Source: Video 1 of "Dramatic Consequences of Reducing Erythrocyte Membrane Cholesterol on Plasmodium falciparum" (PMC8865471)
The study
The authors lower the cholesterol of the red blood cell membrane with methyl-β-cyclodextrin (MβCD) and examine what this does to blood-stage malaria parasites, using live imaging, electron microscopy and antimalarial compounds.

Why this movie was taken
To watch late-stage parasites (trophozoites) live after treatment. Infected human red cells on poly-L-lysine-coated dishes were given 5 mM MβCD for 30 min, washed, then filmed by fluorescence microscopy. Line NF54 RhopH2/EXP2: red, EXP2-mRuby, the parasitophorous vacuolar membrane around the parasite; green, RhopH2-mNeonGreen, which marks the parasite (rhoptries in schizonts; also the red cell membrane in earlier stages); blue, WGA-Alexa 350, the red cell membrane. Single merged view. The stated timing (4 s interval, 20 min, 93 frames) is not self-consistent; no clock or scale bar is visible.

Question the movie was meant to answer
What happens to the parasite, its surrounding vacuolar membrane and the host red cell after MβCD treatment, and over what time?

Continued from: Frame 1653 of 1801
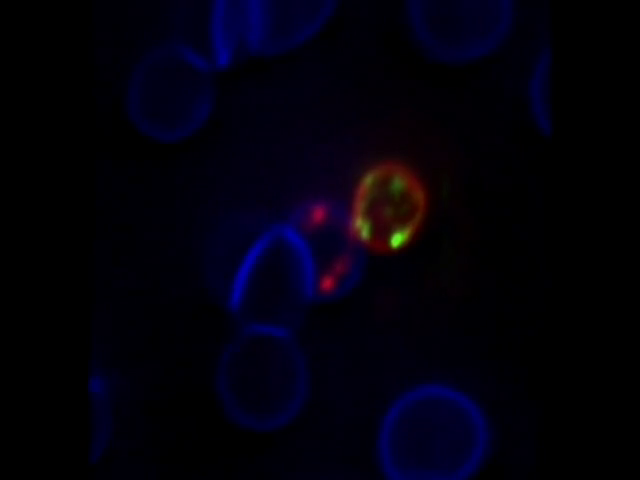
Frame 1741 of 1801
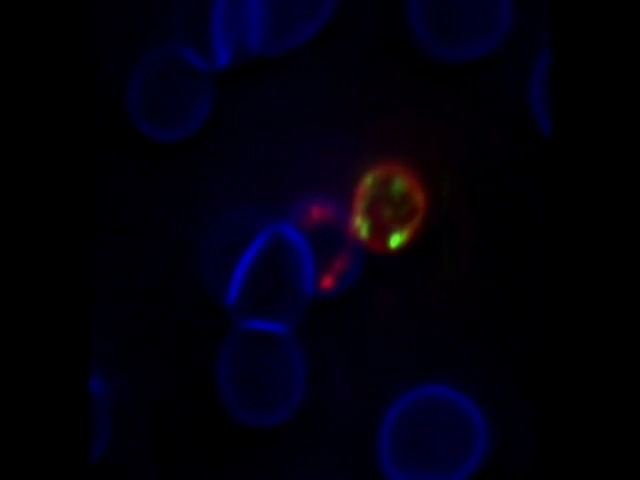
The uninfected cells re-seat together in a single step. The cell below the pale neighbour, the neighbour's own contacts and the emptied host all move back the way they had been drifting from, by a few per cent of a cell's length, and the contact between the two uninfected cells regains a long, bright WGA line. Distant cells do not move. Such quick, joint recovery fits attached cells rocking in and out of the focal plane, probably nudged by weak flow, rather than adhesion peeling apart.

The host's EXP2 changes in the same step. The focus farther from the strand dims and spreads into a short bar along the host's edge, while the strand looks less beaded. The host has probably tilted too, showing a flattened PVM fragment from another angle. True beading or fragmentation of a tether is therefore less supported.

The expelled parasite takes almost no part in this step: EXP2 still rims it, the RhopH2 puncta hold and no merozoites separate. It can evidently stay in place while its host shifts, as a loose or slack link would allow.

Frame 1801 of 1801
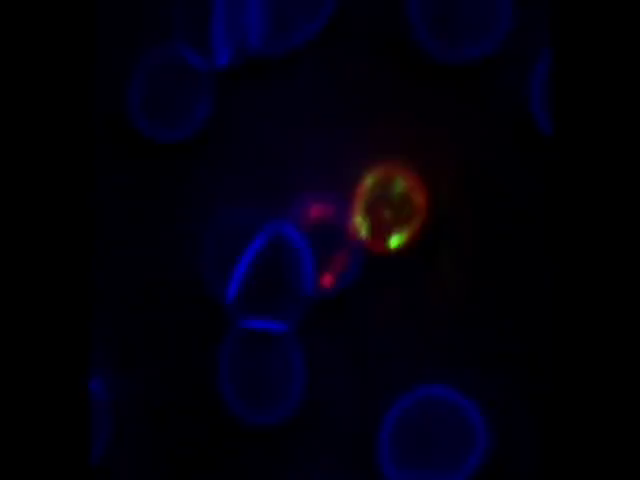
The expelled parasite and its host end the movie at rest. EXP2 still rims the parasite, the RhopH2 puncta keep their arrangement, and no merozoites separate. At the very end the pale neighbour's contacts and the host's EXP2 foci shift very slightly back while the parasite hardly moves. Since the exit the parasite has drifted by nearly a tenth of its length, in the same direction as its host, so the two are loosely associated rather than one being fixed to the dish.

For this cell, the response was a long phase after MβCD washout in which the parasite only turned slowly with its PVM, an abrupt expulsion of the whole parasite just past the midpoint, then no visible recovery or breakdown. That pattern suggests a weakened host membrane failing at a threshold. The uninfected cells had the same treatment and kept their outlines, and in a companion movie a ring-stage parasite stayed inside its treated host, so the late parasite's remodelling of its host, or the load it imposes, probably contributes. In the other companion movie, with cytochalasin D added before MβCD, a late parasite was still expelled, which argues against a need for actin polymerisation. One cell without an untreated control cannot prove the cause, and the parasite's viability remains open.

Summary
A trophozoite-to-schizont *Plasmodium falciparum* sits inside its PVM, which lies within the red cell membrane and its skeleton. MβCD removes cholesterol that helps set the host membrane's mechanics. For just over half the movie (frames 1–1000), the parasite stayed enclosed, bordered unevenly by EXP2 and surrounded by a WGA rim. The only progressive change was a slow turn of the parasite with its PVM, about 9 degrees in all; the vacuole did not round up. One acquisition (frames 1001–1050) caught the parasite half out and pinched into an hourglass, and the next showed it outside. The movie holds 37 distinct pictures, so exit falls about 80 seconds into filming if they are 4 s apart, about 4 minutes if 93 acquisitions fill 20 minutes, or about 11 minutes if these 37 pictures do. The hourglass suggests a local membrane failure, with tension or internal pressure as the probable drive. EXP2 then rimmed the parasite, while EXP2 foci and a strand remained in the host. No separate merozoites appeared, unlike natural egress. From frame 1101 to 1801, the parasite stayed beside a WGA-outlined host, both drifting slightly. Uninfected neighbours kept their outlines.

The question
The movie answers partly. After MβCD, this host expelled an intact-looking parasite; about three quarters of the EXP2 signal left with it and the rest stayed behind. The host kept its WGA outline without fragmenting. Frames 1 and 501 show the enclosed parasite, 1001 to 1101 the expulsion, and 1453 and 1801 the stable aftermath. Each exit step took less than one acquisition interval, but the uncertain clock prevents exact timing. Parasite viability, PVM continuity and host resealing remain unknown. One cell without an untreated control cannot establish cause or frequency. In the companion movies, a late parasite is also expelled after cytochalasin D and MβCD, while a ring-stage parasite is retained after MβCD, which points to late-stage hosts and argues against a need for actin polymerisation.

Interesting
First, EXP2 divides between parasite and host, while visible RhopH2 stays with the parasite. In the half-out state most RhopH2 but only about a fifth of EXP2 was outside, so the parasite may slip ahead of its PVM. The host foci lie where the brightest EXP2 sat before exit, and could be PVM extensions anchored there. The split is clear, its identity uncertain, and sequential exposure of the colours could exaggerate the lag. In the cytochalasin D companion no bright foci stay in the host, so the split may vary. Simultaneous imaging of a second PVM marker, a lipid dye and correlative electron microscopy could test this.

Second, WGA rims the enclosed parasite but not the expelled one, favouring passage through an opening over budding inside host membrane. I am fairly confident, because the same EXP2-bright surface is WGA-poor once outside. Brighter glycophorin labelling, three-dimensional imaging and electron microscopy would check.

Third, the emptied host keeps the infected cell's length but narrows, by roughly a quarter at most, where the neighbour's indented contact becomes convex, starting as the parasite emerges. Expulsion may have relieved pressure on the neighbour, with the host refilling or resealing. The contact change is clear; this explanation is speculative, since tilt could contribute. Volume imaging, with labelled dextran added during or after exit and haemoglobin measured, could separate open from resealed hosts.

